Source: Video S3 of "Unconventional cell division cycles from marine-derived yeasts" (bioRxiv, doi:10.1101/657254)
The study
The authors cultured fungi from the sea around Woods Hole, Massachusetts (plankton tows, sediment, sponge, coral), identified them by DNA sequencing, and filmed isolates to describe how single cells grow and divide. They concentrate on four black (melanized) yeasts and compare them with the standard laboratory yeasts.

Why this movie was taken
It is part of the basic description of one of these black yeasts, Aureobasidium pullulans, an environmental isolate with no mutation or drug treatment described. Live cells lie between a coverslip and an agar pad of the medium type on which they were isolated. This is a single panel of label-free differential interference contrast (DIC) microscopy, 40x dry objective; the grey relief shows cell outlines and internal texture, with no fluorescent marker, so nuclei are not labelled. The movie starts with one cell. Images were taken every 5 min; the printed clock is hours:minutes and runs from 00:00 to 14:00. Scale bar 10 µm.

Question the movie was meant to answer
How does a single cell of this yeast grow and divide over many hours, and when and where do new cells form?

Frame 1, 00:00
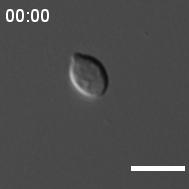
This is a single yeast-form cell of *Aureobasidium pullulans*, a walled fungus whose shape reflects where it has inserted new wall. In budding yeasts such as *Saccharomyces*, Cdc42 marks a cortical site, actin carries secretory vesicles there, and turgor pushes the softened wall outward into a bud. The bud then receives a nucleus and is cut off by a septum. *Saccharomyces* normally makes one bud per cycle, whereas *A. pullulans* is known from other work to be more flexible, growing as yeast, hyphae or thick-walled cells and sometimes making several conidia from one cell. The movie asks which sites this cell uses, how many buds it makes at once, and whether daughters follow the same pattern.

At the start the cell is alone and unbudded, about 10 µm long and 6 µm wide, with no septum or attached daughter visible. It is already polar: one end narrows to a blunt point and the other is rounded. The point is probably a scar from its birth or from an earlier bud, though a very early outgrowth would look similar; only later growth there can tell. Faint internal relief suggests vacuoles or other organelles, but nuclear number and cell-cycle stage cannot be read without a label.

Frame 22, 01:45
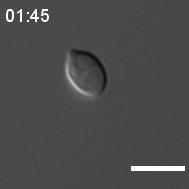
The cell is still in an unbudded growth phase, enlarging without committing to a new site of outgrowth. Over 1 h 45 min its length increases by roughly 6% and its width by roughly 4%, gradually and without a burst. If its depth grows in proportion to width, that is about 15% more volume. Because the lemon-like shape is kept, new wall is probably being added broadly over the surface while turgor stretches it, rather than at one focused Cdc42 patch. In *Saccharomyces*, such a phase is G1, when a cell builds mass before Start; here that is only a guess, since a cell adjusting to fresh agar would look similar.

The pointed end has not extended into a bud, which favours an old scar over an early outgrowth. Inside, folds and rounded compartments rearrange between time points, so the cytoplasm is active; these are probably vacuoles changing shape, though focus also alters this relief. No septum or second nucleus can be claimed.

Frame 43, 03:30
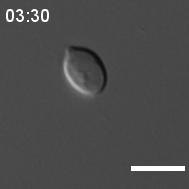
The cell is still enlarging without a bud, at much the same relative rate as before: length and width each gain about 4% over this 1 h 45 min, and its outline area again grows by about 10%. Both axes increase together, so wall is probably still being added over much of the surface. By 3.5 h there is still no discrete bud or visible septum, consistent with a long preparatory phase before division, though DIC cannot show whether the nucleus has already replicated or divided.

The pointed pole has become slightly more beak-like, with the flank beside it now gently concave. A stiff scar would give this shape if the softer wall around it bulged under turgor; a polarity patch beginning to push out there would look much the same. This weakens the earlier case against early outgrowth, and only sustained extension would decide it. Internal compartments keep changing shape, probably vacuoles being remodelled, with no lasting arrangement that would mark a division site.

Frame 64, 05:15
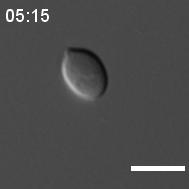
The cell is still in isotropic growth and has not committed to a bud by 5 h 15 min. It gains roughly 4% in length and slightly more in width, a little at a time, so the body becomes plumper. Wall synthesis is therefore probably still spread over the flanks, with turgor stretching the new material, and not focused at one polarity site.

The beak-like pole keeps its size and blunt shape while the body swells behind it, and the concave flank persists. After nearly two more hours without extension, this tips the balance back toward a stiff birth or bud scar, although a scarred pole can still be reused as a bud site later.

Inside, the folds and compartments seen earlier shift and then fade, leaving a more even cytoplasm. Vacuoles may have fused or moved out of focus; DIC cannot distinguish these. No septum is visible, and any nuclear division would be hidden without a label.

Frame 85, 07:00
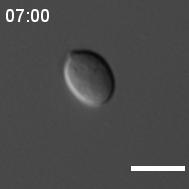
The cell is still growing in all directions without budding, and faster than before: by 7 h it has gained roughly 7% in length and about 10% in width over this interval, against about 4-5% in the last one. The gain is gradual, so wall synthesis has probably sped up over the broad flanks, perhaps because a larger biosynthetic capacity now supplies it. If depth followed width, volume has roughly doubled since the start, enough material to provision offspring, though DIC cannot show whether nuclei have multiplied too. Other work describes multinucleate *A. pullulans* cells, so that is possible here.

The beaked pole does not lengthen; it persists as a small blunt nub while the rounded shoulder beside it bulges. This further supports a stiff scar in a softer, expanding wall. Faint internal folds come and go, and a few small spots are visible near the beaked end by 7 h, probably small vacuoles or lipid droplets. No septum is visible.

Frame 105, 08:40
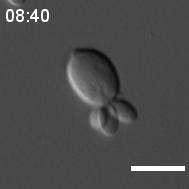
The cell has switched from general swelling to multiple budding: it makes at least three buds almost at once, clustered at the rounded pole opposite the beak. The mother first keeps swelling, adding about 3% to length and width between 7 h and 7 h 35 min, then holds her width steady as budding begins. Her pole is smooth at 7 h 35 min, carries several tiny bumps by 7 h 50 min, and by 8 h 40 min bears oval buds, the clearest about 5-6 µm long. Wall synthesis and secretion have therefore probably been redirected into the buds, which start round and then lengthen outward.

*Saccharomyces* normally lets one Cdc42 patch outcompete the rest; here several polarity sites probably coexist and share supplies, since the buds keep broadly similar sizes. The beak stays inert, strengthening the scar interpretation. Folds near the bud necks late on may be vacuoles or other organelles moving toward the buds. Each viable daughter needs a nucleus, which a multinucleate mother could supply, but neither nuclei nor septa can be seen, and overlapping buds may hide a fourth.

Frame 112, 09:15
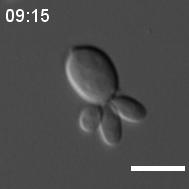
The three buds are still growing together, and growth is now polarized: the two clearest lengthen from about 5.5 to 7-7.5 µm in 35 min but widen little. Secretion is therefore probably focused toward their tips, with turgor extending the new wall there. Neither outgrows the other, which supports several polarity sites sharing one supply. The mother keeps its size and the beak stays inert, so the rounded pole remains the only budding site. The folds near the necks fade by about 09:00, leaving no sign of what, if anything, passed into the buds.

The third bud, long overlapped by its neighbour, becomes more exposed gradually, then abruptly between 09:10 and 09:15 lies beside it with a rounder outline. That is too quick for growth; the bud probably pivoted or tilted as crowded siblings pushed apart. Its neck may also have loosened after septation, but no septum is resolved and separation is unproven. No fourth bud appears from behind it.

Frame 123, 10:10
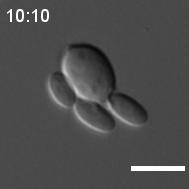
The mother is now releasing her first daughters, so this round of budding is moving from growth into separation. The long-overlapped bud tilts gradually until 09:35 and lies flat beside its sibling at 09:40. Then both move in one 5 min step: between 10:05 and 10:10 it jumps to the mother's flank, several micrometres from the budding pole, while the middle daughter swings side-on to the pole. The first has therefore detached and the middle one probably has too, while the third still points outward from its neck. The first daughter's elongated, roughly 7.5 µm outline also means the rounder shape at 09:15 was a tilted view, and the pivot then may already have been a loosened neck.

Separation is thus close in time but not strictly simultaneous. Septa have probably sealed each neck and enzymes cut the shared wall. A small knob shows at the pole between the remaining necks at 10:05, just before the jump; it could be a new bud levering the daughters off, or a neck remnant. The two largest daughters lengthen to about 8.5 µm; the mother and her beak barely change.

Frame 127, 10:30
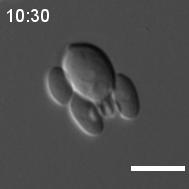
The mother releases her last attached daughter and starts a second round of budding at the same pole, almost without pause. Between 10:10 and 10:15 the third daughter swings from pointing outward to lying along the mother's flank, a jump best explained by its neck giving way. Relief is already visible at the vacated pole by 10:15, and by 10:30 it has become a cluster of narrow projections about 3-3.5 µm long, probably two or three new buds. Their steady extension argues against leftover neck wall, and they probably nudge the neighbouring daughters apart.

The first round followed more than 7 h of swelling; this one needs no visible regrowth. The mother has probably kept enough cytoplasm, and perhaps nuclei, while polarity proteins re-form patches at this pole. DIC cannot show whether they reuse the same necks. The beak stays inert.

An oval spot over the middle daughter sharpens and enlarges in step with the projections. It holds its place beside the mother's pole while that daughter shifts sideways, so it is more likely part of a new bud overlapping the daughter than a vacuole inside her.

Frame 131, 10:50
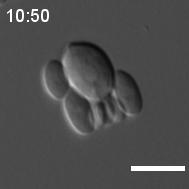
The mother's second brood is now clearly growing out: at least three slender buds lengthen side by side from about 3.5 to 5 µm in 20 min, a pace broadly like the first brood's. They gain length while staying narrow and parallel, so secretion is probably focused at each tip, again with several polarity sites drawing on one supply. The rounded pole is thus a reusable site for multiple budding, while the mother barely changes size and the beak stays inert. A fourth bud may be hidden in the overlap.

The growing buds probably wedge the released daughters apart: the gap between the two flanking them roughly doubles, and the farther daughter shifts along the mother's flank. None of the three daughters shows a bud of its own.

The oval spot over the middle daughter stays beside the buds while that cell moves away, thinning to a sliver at her edge; this strengthens the reading that it is the area where a bud overlaps her.

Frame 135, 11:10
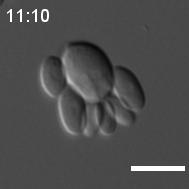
The second brood is still elongating, and its buds are now filling out: three lengthen from about 5 to 6-6.5 µm in 20 min, while the outer parts of at least two broaden from narrow fingers into rounded ends about 3 µm wide. Wall synthesis has probably spread from the extreme tip over more of each bud, while the necks stay narrow. All three advance together, again suggesting polarity sites sharing supplies from a mother whose size barely changes.

The buds fan apart and probably push the released daughters aside. The middle daughter shifts about 1-1.5 µm and appears to press the first daughter along the flank toward the beak. None of these daughters has visibly budded.

Only three tips emerge from the fan, making a hidden fourth bud less likely. Lens-shaped relief persists where cells touch, further favouring overlapping cells over a vacuole. A crease near the mother's budding pole at 11:10 may be a vacuole margin; nuclear entry and septation remain invisible.

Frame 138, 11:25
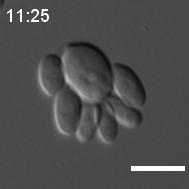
The mother is still pouring growth into her second brood: its three buds lengthen together from about 6-7 to 7.5-8 µm in 15 min, at least as fast as before. Their outer parts round out to over 3 µm wide while the bases near the mother stay narrower, giving a club shape. Secretion and wall synthesis are therefore probably concentrated in the outer halves, with each neck kept narrow, perhaps by a septin collar as in *Saccharomyces*. The mother does not enlarge, so her supplies still seem to go outward.

The bud beside the middle daughter swells at its tip as that daughter shifts nearly 1 µm away, and the lens-shaped relief between them disappears. This supports overlapping cells over a vacuole. The third daughter also slides slightly toward the beak, probably pushed by its neighbouring bud.

The mother's crease is gone, and at 11:25 a small round body appears centrally, perhaps a vacuole or nucleus. No daughter has budded or new neck separated.

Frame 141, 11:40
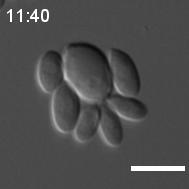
The second brood is shifting from lengthening to filling out, and its necks are probably maturing for separation. The buds gain at most about 0.5 µm in 15 min, reaching about 7-8 µm, while their inner halves broaden, so wall synthesis has probably spread over the whole bud. The change is gradual to 11:35; by 11:40 the club shapes have become ovals, and the bud beside the third daughter is a spindle tapering to a point at the mother. The narrow stalks I read as necks therefore included much of the bud body.

That bud swings outward by roughly 20°, and the third daughter slides more than 2 µm toward the beak, probably pushed by it. The sharp final change resembles the shifts before the first brood separated, so its neck may have septated, but it still touches the pole and release is unproven.

The mother keeps her size. Her round body, joined by a fainter one at 11:30, fades by 11:35; vacuoles or nuclei moving through focus could both explain this.

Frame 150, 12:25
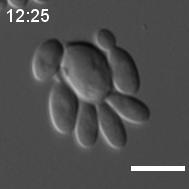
The daughters are now becoming mothers: the third daughter makes its own bud about 1.5 h after release. A tiny bump appears by 11:50 at its end nearest the beak and becomes a round bud nearly 4 µm long by 12:25, with a tight neck. The daughter itself does not enlarge, so secretion has probably been focused at one Cdc42 site. It makes one bud, not several, and without its mother's long swelling phase; a smaller cell may have supplies, or nuclei, for only one. Whether this is its birth pole cannot be traced.

A small knob emerges between the first and middle daughters, clearest at 12:25, probably the middle daughter's first bud. The first daughter, slightly plumper, is displaced and tilts abruptly after 12:20, perhaps pushed by it.

The second brood gains only about 0.7-1 µm in 45 min and stays at the mother's pole. Growth is slowing, consistent with septation, but the swing at 11:40 did not lead to prompt release as I had suspected. Shifting relief inside the mother is probably vacuolar.

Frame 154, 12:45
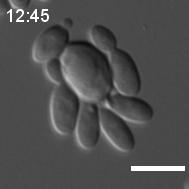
All three first-brood daughters are now budding, one bud each, and the mother is probably starting a third brood. The third daughter's bud lengthens from about 4 to just over 5 µm and becomes oval. The knob I noted grows to nearly 5 µm and stays joined to the middle daughter's end while the first daughter slides almost 3 µm away, confirming whose bud it is and probably what pushes her. The first daughter, barely enlarging, starts a bud at the end away from this push: a faint bump at 12:30, nearly 2 µm wide by 12:45. The daughters released earlier bud later, so time since separation alone does not set budding.

At the mother's pole, two second-brood cells shift outward by about 0.5-1 µm, gradually, and their bases pull back. A small knob appears between them by 12:35, another beside the third daughter by 12:40, and a faint oval over the base of the remaining second-brood cell by 12:45. Several points emerging almost together suggest new buds wedging in as the old necks loosen, much as around 10:15. Neck remnants would look similar; only growth will decide, and complete release is unproven.

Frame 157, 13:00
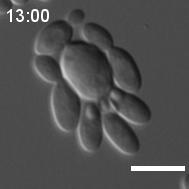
The mother is now growing a third brood at the same pole: the small knobs in the gap between the two outer second-brood cells extend steadily to about 1.5-2 µm, which favours buds over neck remnants. The oval relief at the base of the remaining second-brood cell enlarges smoothly beside the pole to about 2 µm, so it is probably another bud overlapping that cell, though a vacuole inside it is possible. The knob beside the third daughter also enlarges and comes to lie over the outermost second-brood cell's base, probably a further bud. New broods thus first show near 07:45-07:50, 10:05-10:15 and 12:35-12:40, a recurring budding cycle of roughly 2 h 20-30 min without renewed swelling.

The middle second-brood cell's base retreats about 1 µm, and its outer neighbour pivots abruptly after 12:55. Their necks have probably given way, with new buds wedging them outward.

Every first-brood daughter continues its single bud. The first daughter's expands fastest, from nearly 2 to 3 µm, and stays round; the middle daughter's, now about 6 µm, lengthens and swings outward, probably pushing the first daughter toward the beak.

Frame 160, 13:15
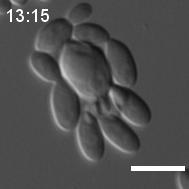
The mother's third brood is confirmed: the buds keep extending from the same pole and wedge the second brood away. The second-brood cell nearest the middle daughter moves outward by about 1.5-2 µm, fastest just after 13:00. As it retreats, its basal oval trails behind and is joined to the mother by newly exposed relief, so this is an overlapping bud rather than a vacuole. That bud and the one in the central gap are now roughly 3-4 µm long and narrow, again suggesting tip-focused secretion at several sites. That cell has therefore almost certainly been released. The knob that came to overlie the outermost cell now shows as a streak lengthening across her base, probably another bud, though overlap leaves this unsettled.

The first daughter's bud lengthens from about 3 to 4.5 µm and becomes oval, and the middle daughter's reaches about 7 µm. The third daughter's bud barely grows, so it may be nearing separation, though no septum is visible. That pair slides toward the beak, probably pushed by crowding, until its bud meets the first daughter. The mother keeps her size; new folds near her beak could be vacuolar or overlap from this bud.

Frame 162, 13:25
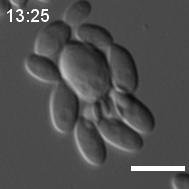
The mother's third brood keeps extending from the same pole and is still pushing the second brood away. The narrow bud in the gap between the two outer second-brood cells reaches about 4 µm, and its neighbour, clearer now as a rounded body on a pale stalk, lengthens by roughly 0.5 µm. All three second-brood cells move outward by about 0.5-1 µm. As the outermost retreats, pale relief appears between the mother and the streak lying over its base, so this is probably a further bud, though a vacuole within that cell is not excluded.

The first daughter's bud gains roughly 0.5 µm. The third daughter and her bud slide back about 1 µm toward the budding pole, reversing their earlier drift, and a gap opens beside the first daughter; that growing bud probably pushes them. The middle daughter's bud barely lengthens but swings outward, mostly after 13:20, so its neck may be loosening, although separation is unproven.

The folds near the beak fade while the mother keeps her size.

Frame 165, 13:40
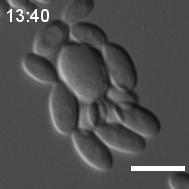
The mother's third brood is now clearly broader than the central gap alone showed, with at least three buds growing from the same pole. The pale relief beside the outermost second-brood cell emerges steadily as an oval body about 5-5.5 µm long, reaching back to the mother, so it is a bud rather than the vacuole I had left open. Part of its apparent growth is simply exposure as its neighbour retreats. Beside the middle daughter, the rounded body and its stalk become a longer form of roughly 4.5-5 µm, perhaps two overlapping buds, so the brood size remains uncertain.

Growth is probably doing the pushing: all three second-brood cells move outward by about 1-2 µm, the one nearest the middle daughter pivoting as its base retreats. The third daughter and her bud shift back toward the beak, closing the gap beside the first daughter, probably because the newly exposed bud presses on her end.

The mother keeps her size. A ring about 3 µm wide sharpens inside the first daughter, perhaps a vacuole or nucleus coming into focus.

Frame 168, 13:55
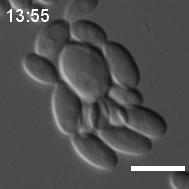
The mother's third brood is still elongating. The bud beside the third daughter gains about 0.7 µm, to roughly 6.5 µm, and the form beside the middle daughter extends by a similar amount. A second pale edge emerges along that form from 13:50, and its rounded tip now overlies the nearest second-brood cell. This supports two overlapping buds, making a brood of at least four likely.

About 75 min after emergence, these buds are shorter than the second brood was at that age. More sites may be sharing the mother's supply, or crowding may be slowing extension, though overlap makes length uncertain.

Growth probably still drives the rearrangement: the two outer second-brood cells move about 0.8 µm farther from the mother, while the one nearest the middle daughter mostly pivots. The middle and third daughters' buds barely grow and stay in contact with their parents.

The first daughter's ring shrinks, then breaks up by 13:55, which suits a remodelling vacuole better than a nucleus, unless focus changed.

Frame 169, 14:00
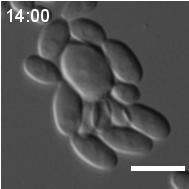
The newest brood is probably shifting again as the colony outgrows its space. The mother's bud beside the third daughter suddenly looks shorter and plumper, about 5-5.5 µm instead of 6.5 µm long. A walled bud is unlikely to shrink that fast, so it has probably tilted, much as the first brood did at 09:15. Its neck may be loosening, but it stays beside the budding pole and no septum or release is visible. The third daughter shifts almost 1 µm away from it and the outermost second-brood cell about 0.5 µm, probably through pressure from the turning bud. The other third-brood buds barely change in 5 min. The first daughter also looks slightly narrower, so rolling or focus may explain her lost ring as well as vacuole remodelling does.

Over 14 h, the mother swelled for more than 7 h, then produced three successive multi-bud broods from one pole without using her beak; each first daughter made one visible bud.

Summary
This *A. pullulans* cell grew first and divided later. For more than 7 h it swelled from about 10 × 6 to 12 × 8 µm, roughly doubling in volume if depth followed width, probably by inserting wall broadly under turgor. Swelling stopped near 07:35, and at 07:45-07:50 it switched to polarized growth: at least three buds emerged almost together at the rounded pole, opposite the inert beak. Several Cdc42-type polarity sites probably coexisted, sharing one supply of secretory material while the mother stayed nearly constant in size.

The first daughters loosened from about 09:40 and sprang off the pole between 10:05 and 10:15. A second brood of three appeared at the same pole in those minutes. These buds began narrow, then filled out and were displaced from about 12:40. A third brood, probably of at least four, followed from 12:35-12:40. Growing buds probably wedged older siblings aside. From 11:50 the released first-brood daughters started one bud each. Nuclear division and septation remained invisible throughout.

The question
The movie answers the question partly. It is clear on growth and on the timing and place of budding for this one mother: long unbudded swelling (00:00 to about 07:35), then near-synchronous multiple budding from one pole (08:40), repeated without visible regrowth (11:10; 13:00–14:00). Broods first showed near 07:45-07:50, 10:05-10:15 and 12:35-12:40. The first-brood daughters budded singly from about 11:50 (13:00).

It is less clear on division itself. Displacement shows that daughters detached, but no septum, nuclear count or exact moment of cytokinesis can be read. Overlap leaves the third-brood count uncertain, and the daughters' birth poles could not be traced. One founder cannot show how typical this is; the authors' companion movie of other *A. pullulans* founders includes one with a similar pattern of two-bud broods and others that first grow broad lobes.

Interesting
1. Bud number may scale with mother size or nuclear number: the large mother made three or more buds per brood, each smaller daughter only one. Confidence is high for the difference, low for the cause here, since age could also matter. In other work larger *A. pullulans* cells have more nuclei and tend to make more buds [PMC12247967], and most daughters receive one nucleus, with the rest staying in the mother [PMC13131616]; the authors of this movie found the link between nuclei and buds weak. Labelled nuclei, filmed in mothers matched for size but differing in age, would separate these.

2. The mother repeated broods about every 2 h 20-30 min at one pole, so she may keep a polar landmark and a cell-cycle clock uncoupled from her own growth. Confidence is moderate: there are only two intervals from this cell, although a companion founder also re-budded at one pole, at roughly 2-2.5 h intervals. Mother cells can also run cell cycles in which they enlarge without budding [PMC13131616], so nuclei may have multiplied during the long swelling. Imaging tagged Cdc42 or septins alongside a nuclear marker, plus scar staining, would show whether the same necks are reused and whether nuclei divide together.

3. Sibling buds stayed similar in size, so their polarity sites may share supplies evenly instead of one winning. Confidence from this movie is moderate, because overlap and tilt affect lengths, but other work supports it: siblings grow at similar rates because their polarity sites are equalized, with no sign that lagging buds catch up [PMC12247967]. Following Cdc42 and secretory vesicles in 3D, then ablating one bud, would test whether the survivors inherit its share.

